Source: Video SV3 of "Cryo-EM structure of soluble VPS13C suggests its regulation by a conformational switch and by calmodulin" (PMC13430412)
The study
The authors examine the structure and regulation of VPS13C, a large bridge-like protein thought to move lipids between the endoplasmic reticulum and lysosomes, and test among other things whether cytosolic calcium influences where it goes in the cell.

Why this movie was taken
It is a calcium recording accompanying biochemical experiments on thapsigargin-treated HEK293T cells. The cells express the calcium indicator R-GECO (magenta, brighter when calcium rises); expression level can differ from cell to cell. Thapsigargin (TG), a blocker of the ER calcium pump, is added to the dish during recording to a final 1 µM at t = 6 s; a "1µM TG" label is printed in later frames. Single panel, live cells, spinning-disk confocal at 37 °C. The printed clock runs from 00:00 to 04:12, read as min:s (about 1 s per frame, played at 30× speed). Scale bar 20 µm. VPS13C is not shown.

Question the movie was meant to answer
Does the R-GECO signal change after thapsigargin is added and, if so, when, in which cells and for how long?

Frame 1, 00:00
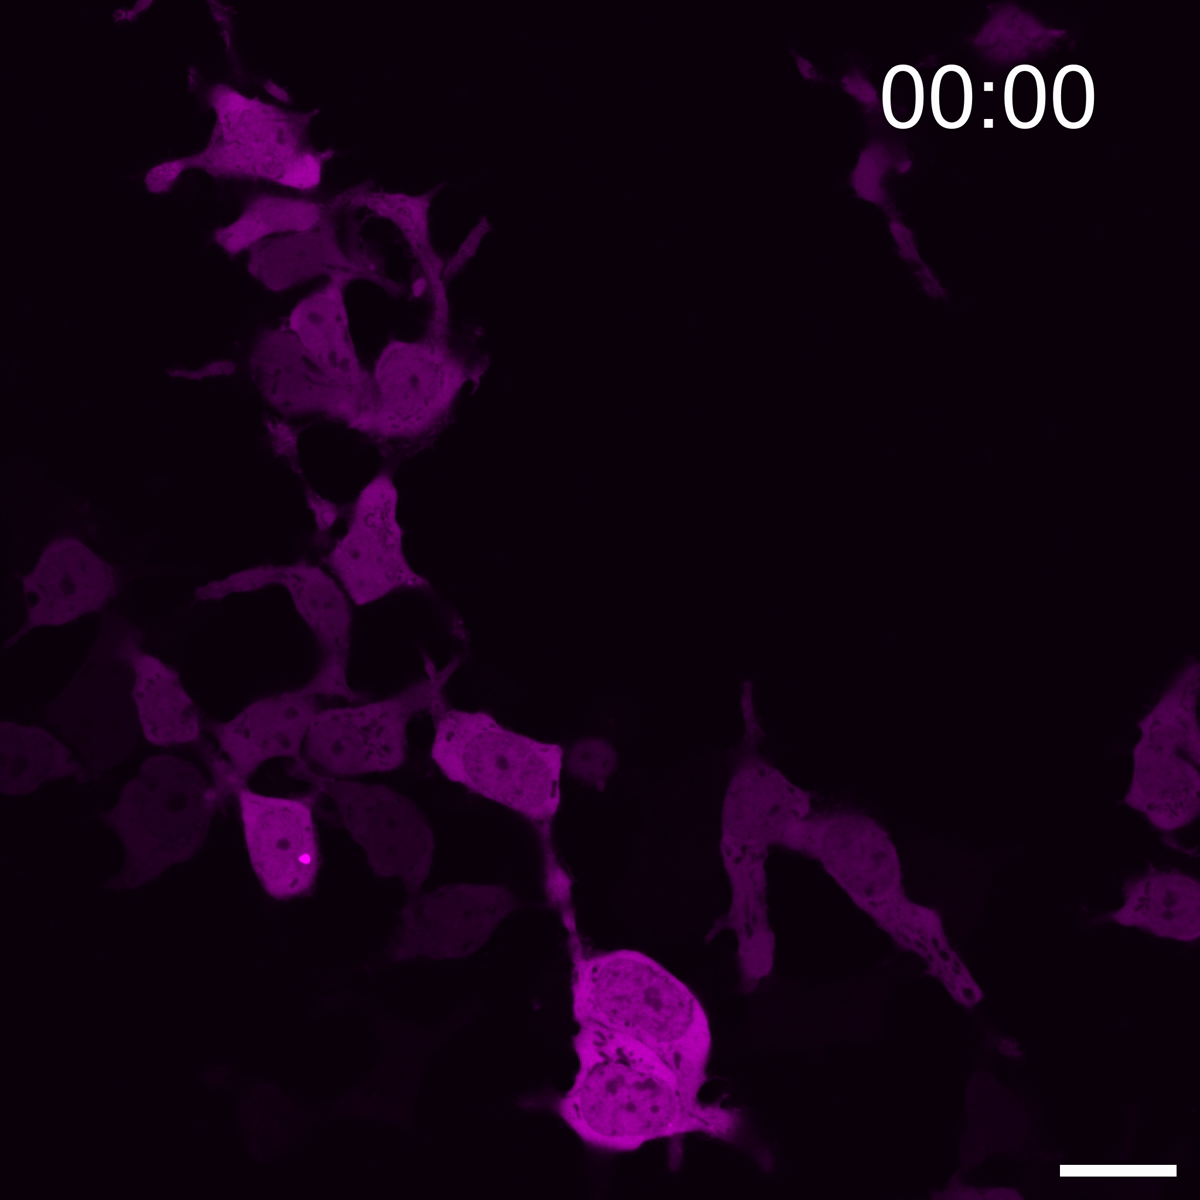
These HEK293T cells keep cytosolic calcium very low, typically around 100 nM, while the ER holds hundreds of micromolar. The store constantly leaks, and SERCA pumps in the ER membrane spend ATP returning the ions, while plasma-membrane pumps export the rest. Thapsigargin, due at 6 s, will block SERCA and leave the leak unopposed. From other work, cytosolic calcium should then rise, and the emptying ER can activate STIM proteins that open Orai channels, prolonging the rise if the medium contains calcium. The experiment asks whether and when this happens here; VPS13C itself is not visible.

For now the cells are untreated, and this frame supplies the baseline. R-GECO is spread through cytoplasm and nucleus, so it samples both, and it is excluded from nucleoli and from small dark cytoplasmic profiles, probably vesicles or mitochondria. Neighbours differ severalfold in brightness, with a rounded pair much brighter than the faint cells around the clusters. This most likely reflects uneven expression, although a single-wavelength indicator cannot exclude differences in resting calcium, so each cell must be compared with its own start. The compact bright spot in one cell is probably aggregated indicator. One frame cannot show whether any cell is already oscillating.

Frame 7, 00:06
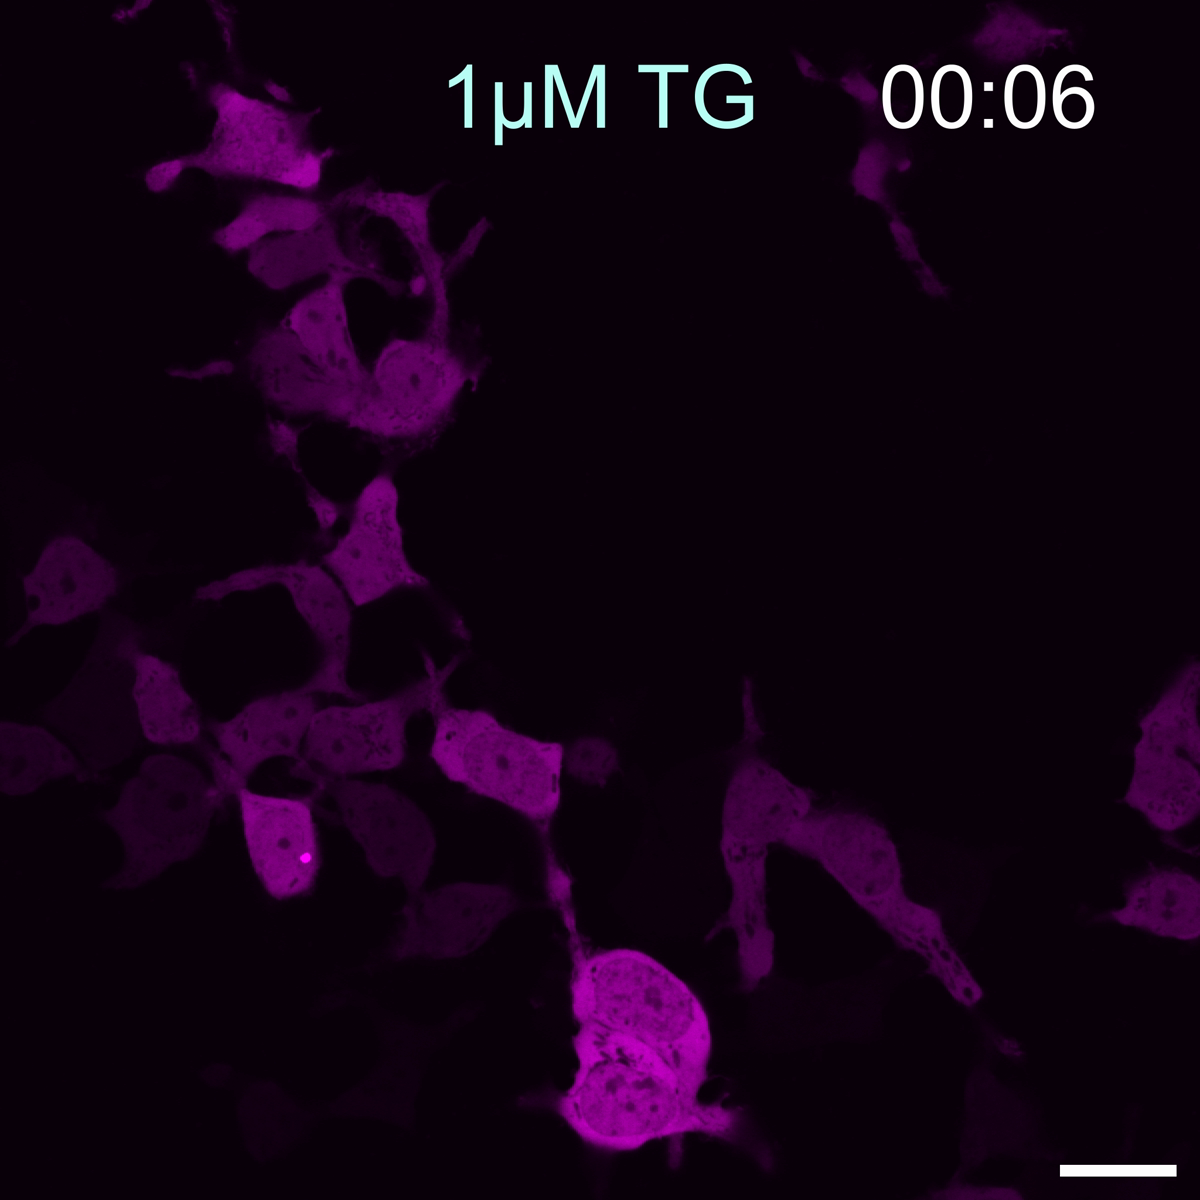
The cells hold cytosolic calcium steady through these six seconds, so leak, SERCA uptake and export still appear balanced. Each cell keeps close to its own starting R-GECO signal, with no flash or wave in the bright rounded pair, the clusters or the faint cells. That gives a short but usable baseline: no cell is visibly spiking, although six seconds is too brief to exclude slow oscillations. The lasting differences between neighbours fit uneven expression better than passing calcium transients.

Thapsigargin is only now arriving; its label is already on at 00:05. The absence of an immediate jump is expected, because the drug must mix through the medium, cross the plasma membrane and bind SERCA. Even then it opens no channel: calcium can build up only as fast as the ER leaks. The addition itself has so far triggered no visible mechanical calcium response.

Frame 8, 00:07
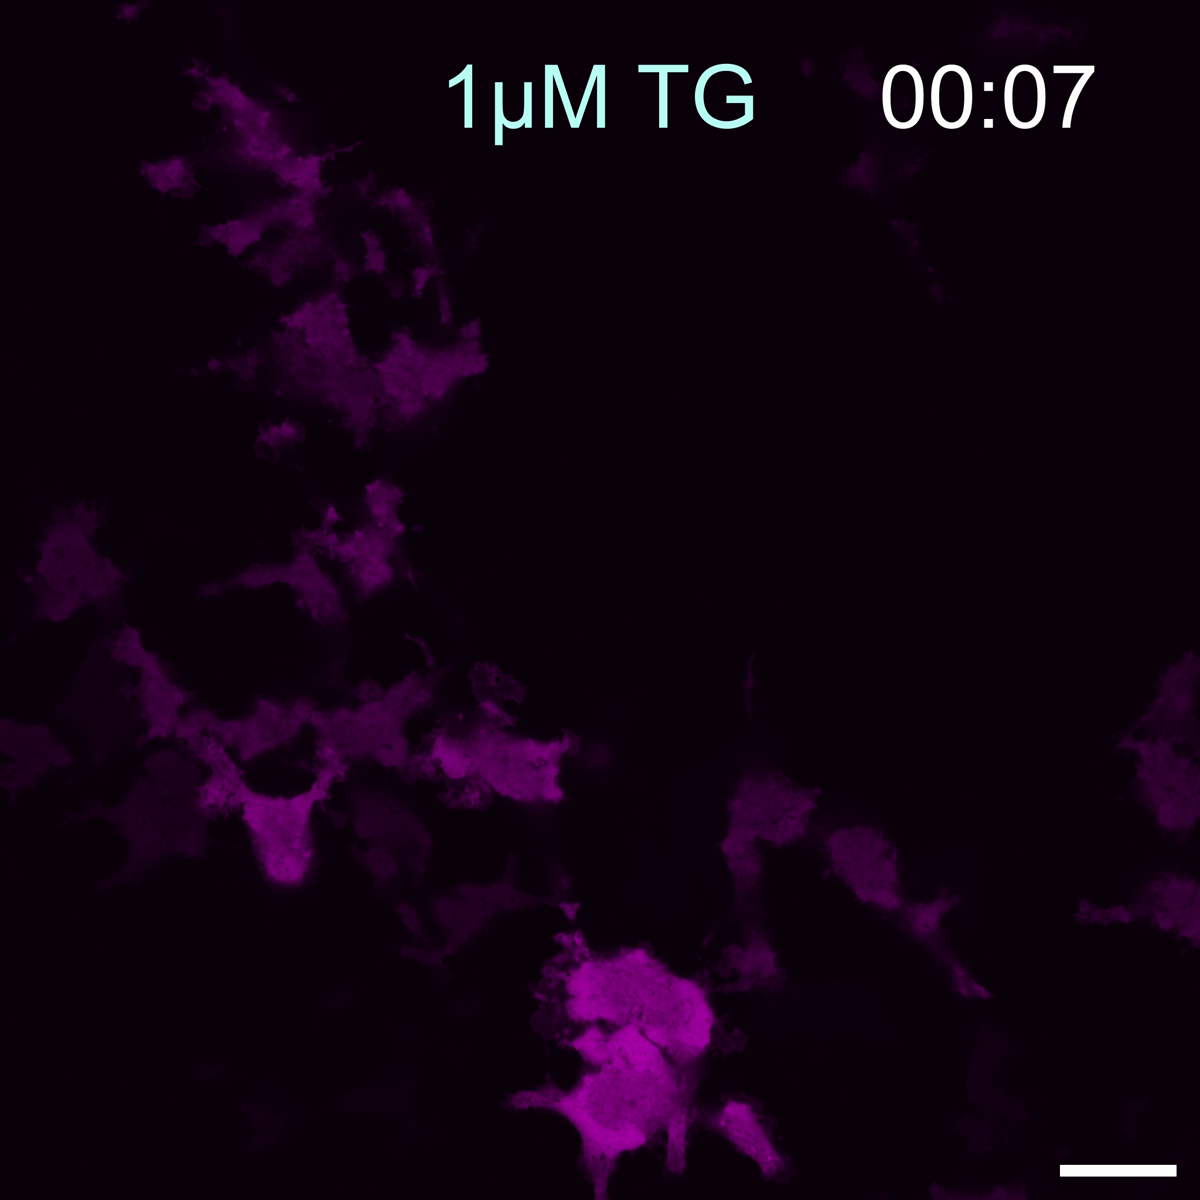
The cells have probably not changed their calcium in this second. The plane has dropped to where they grip the glass, most likely because adding the drug disturbed focus. In every cell at once, nuclei, nucleoli and the dark cytoplasmic profiles vanish, and smooth cell bodies give way to ragged, spiky-edged footprints. These look like the thin basal cytoplasm, with small lamellae and filopodia-like extensions holding the cells down. Real retraction would not remodel a whole field within a second, nor would it erase the nuclei.

R-GECO looks dimmer in most cells because this layer is thin and partly out of focus, so the dimming does not report falling calcium. Blocking SERCA should push calcium up anyway. The bright pair remains brightest, consistent with its higher expression. No cell shows a convincing rise yet, but a small early one could be hidden. Later signals can be compared with the 00:00–00:06 baseline only if the original plane returns.

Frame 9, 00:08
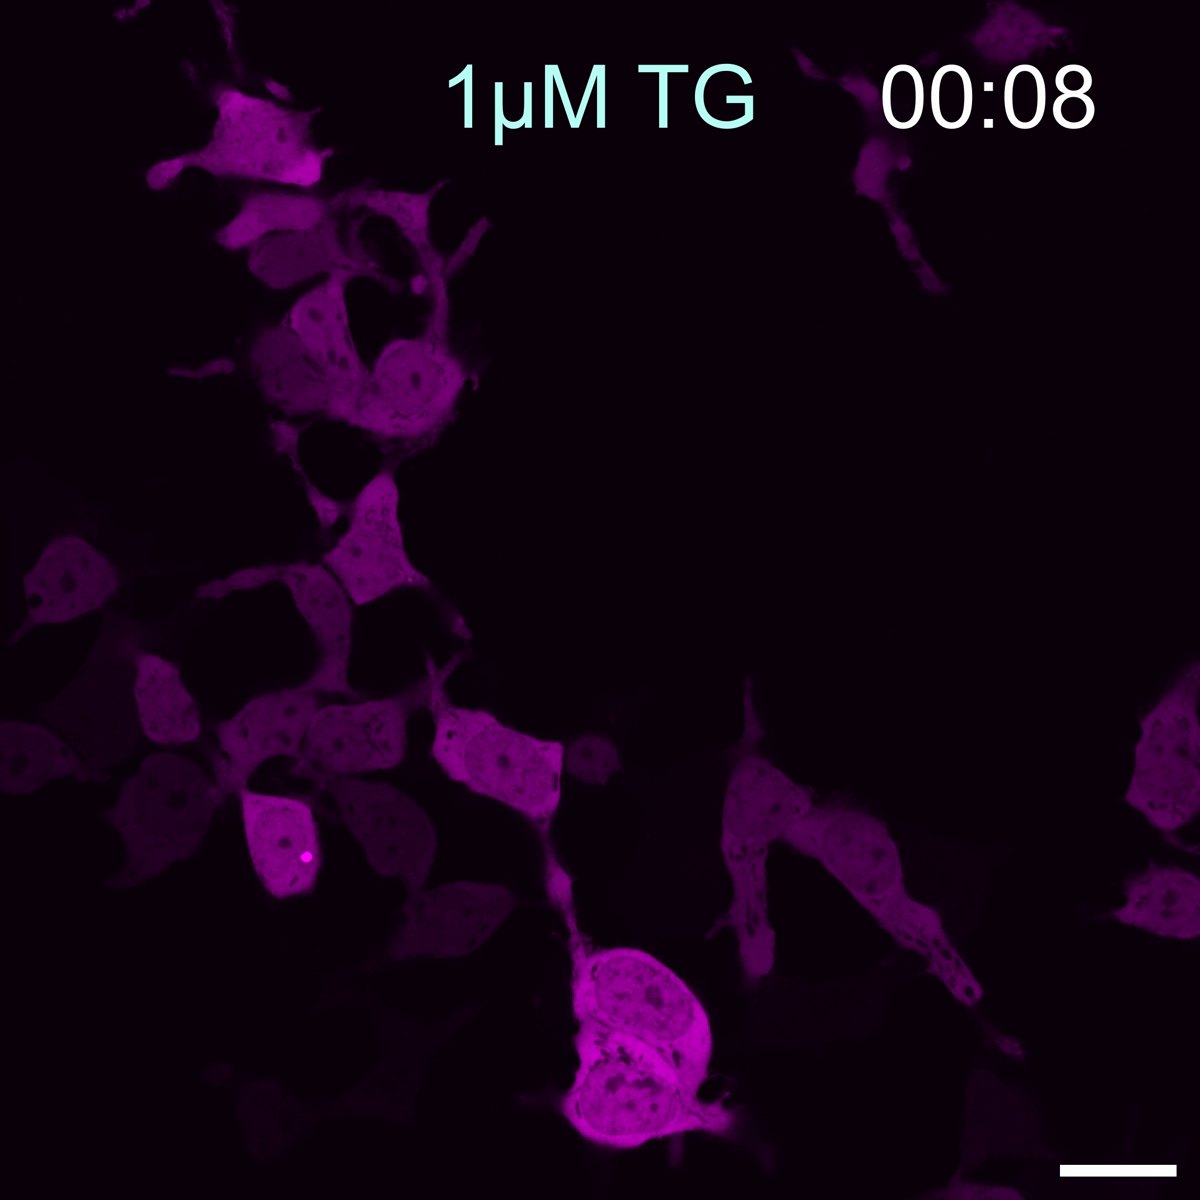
The cells are back in view at mid-height, and they have most likely still not raised their calcium two seconds after thapsigargin. Nuclei, nucleoli, the dark cytoplasmic profiles and the compact bright spot in one cell have all returned within a second. This confirms that the ragged footprints were a focus shift and that no cell had retracted or been damaged. R-GECO looks brighter than at 00:07 because a thicker part of each cell is sampled again, so this gain should not be read as calcium release.

The cells keep their earlier ranking, with the rounded pair brightest and faint neighbours still faint, and no cell shows a local flash or wavefront. SERCA block may already be starting, but the leak has probably not yet outrun export and cytosolic buffering. Comparison with the baseline is possible again, though a slightly different plane could mask a small rise.

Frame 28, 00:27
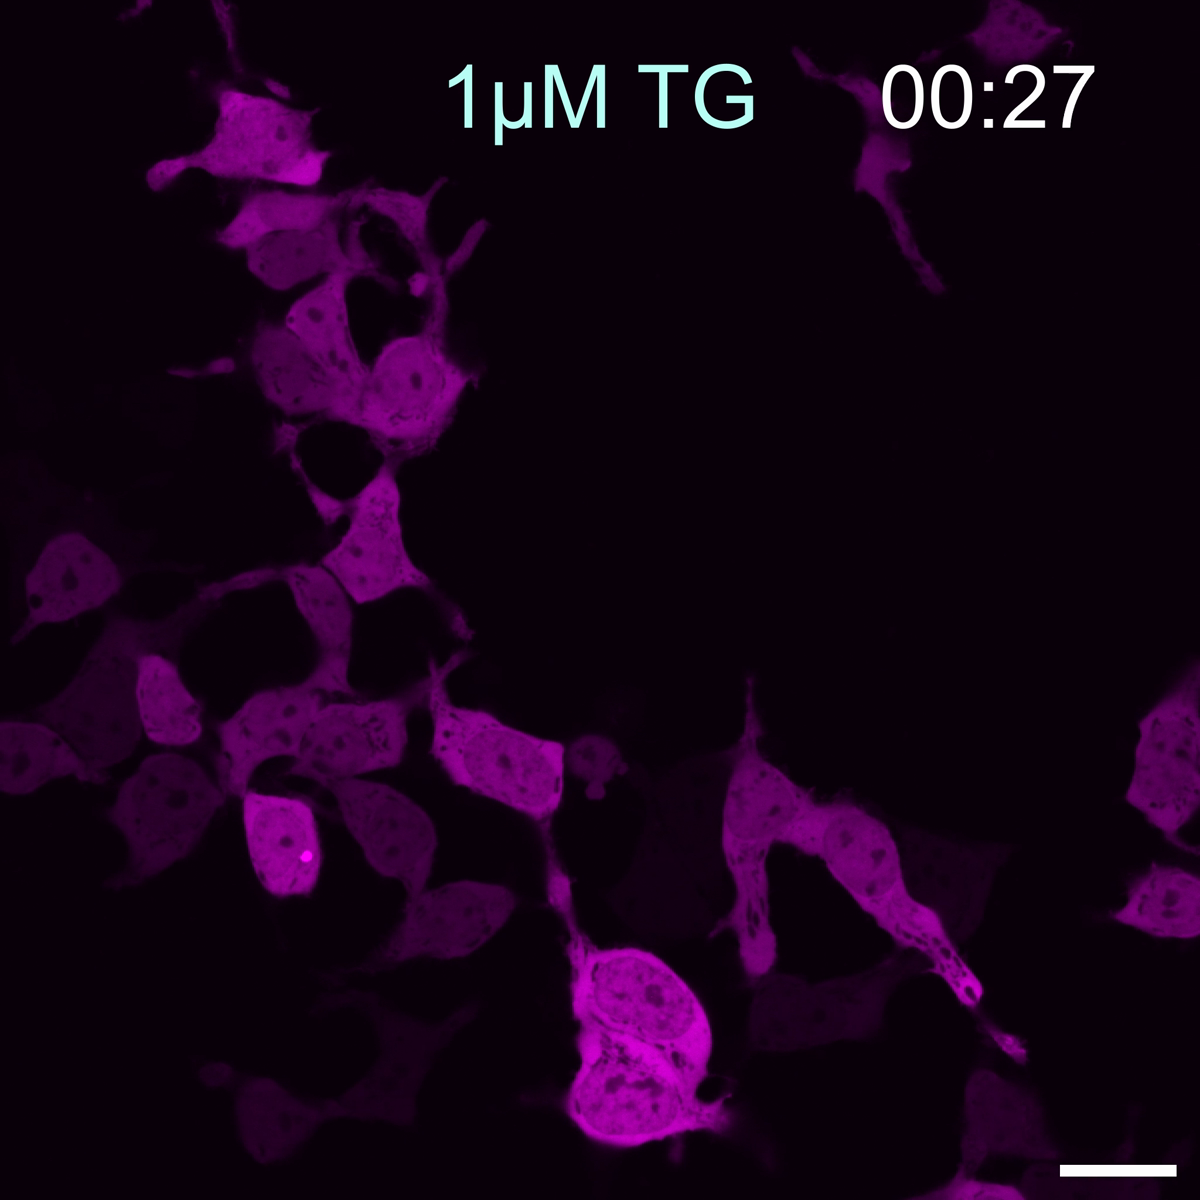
The cells are beginning to raise cytosolic calcium, and the faintest ones lead, about 12 seconds after thapsigargin. In the low expressers around the forked pair, at the lower left and near the field's edge, R-GECO leaves its starting level at about 00:18 to 00:20 and is already two to nearly four times higher by 00:27. The forked pair follows from about 00:20 and gains roughly two-thirds, while the upper cluster and the very bright pair have gained only about a tenth to a quarter.

This lag and ramp fit an ER leak that is no longer recaptured by SERCA and is starting to exceed export and buffering; a sudden channel-driven release would more likely appear as a flash or sweeping wave. Because R-GECO binds calcium, cells with little of it may simply need less leaked calcium for free calcium to rise, which would put them first. The plane shifts again from 00:09 and settles slowly, so the gain in the forked pair's thin process is exaggerated, but focus cannot explain a threefold rise across whole cell bodies. Calcium entry through Orai cannot be distinguished from ER leak here.

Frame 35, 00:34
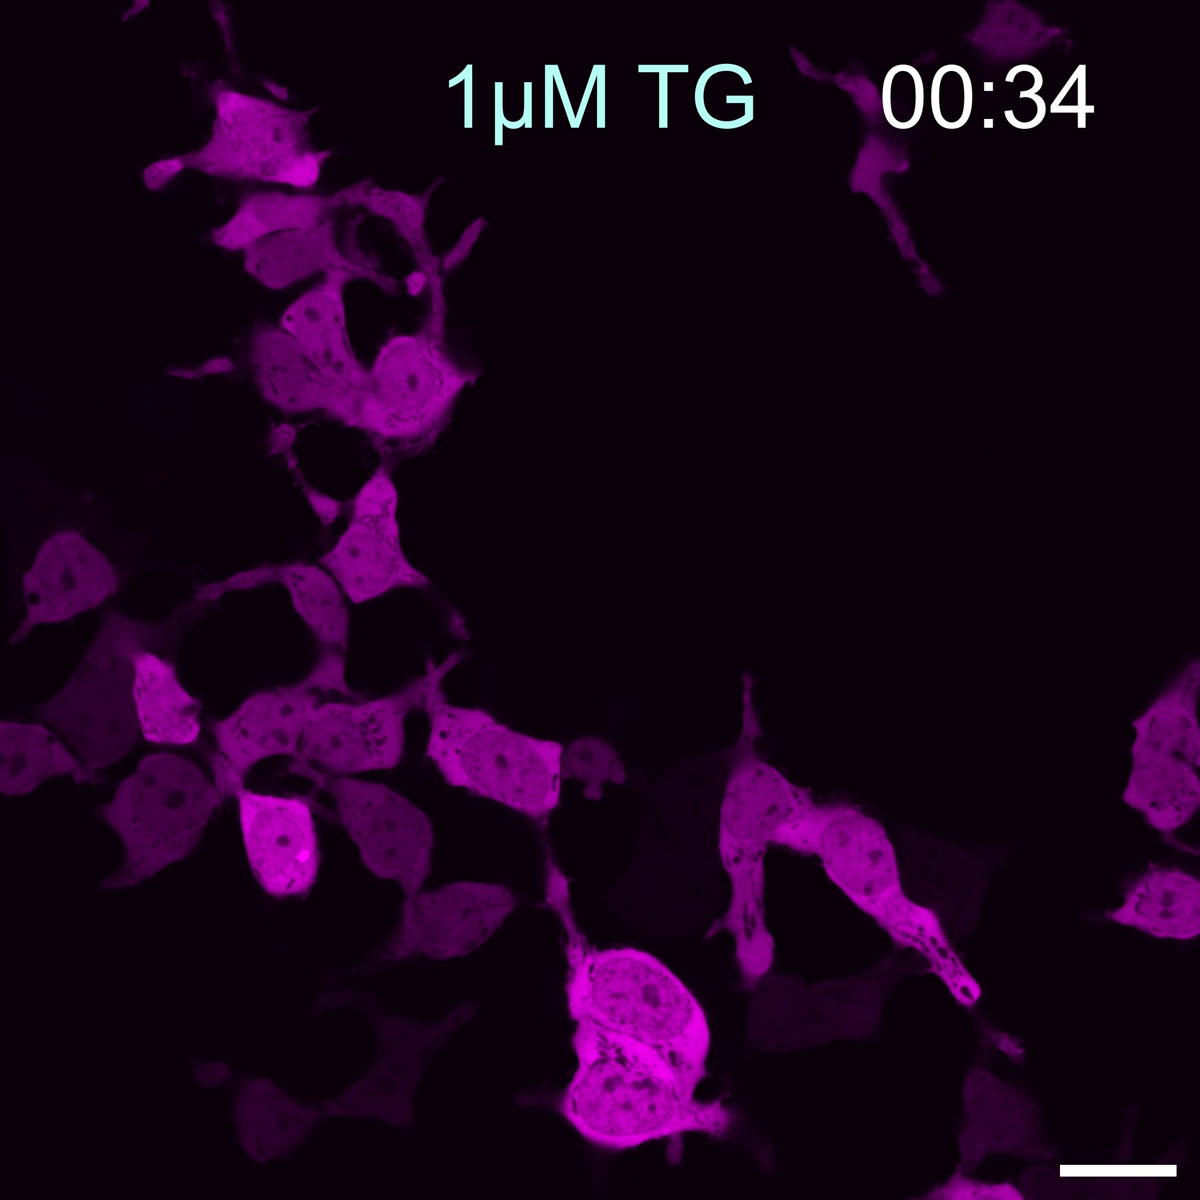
The calcium rise now reaches nearly every cell as ER leak continues to outpace clearance, almost half a minute after thapsigargin. R-GECO has more than doubled in the small cell up and to the left of the spot-bearing cell, in the forked pair's right-hand member and in several dim to mid-bright neighbours of the lower cluster. The spot-bearing cell is up by about half, and the triangular cell and upper cluster by a quarter to somewhat over a doubling. The increase builds over several seconds without a wavefront passing between neighbours, so each cell is probably leaking from its own store at its own pace. Nuclei brighten along with cytoplasm, as expected if calcium equilibrates through nuclear pores.

The faint cell between the forked pair and the rounded pair is already levelling off at more than four times its start, so its small gain here reflects an early peak rather than a weak response. The rounded pair has gained only about a fifth. The compact spot stays at the display maximum and merely loses contrast as the cytosol around it brightens. Orai entry may be contributing by now, but this recording cannot separate it from leak.

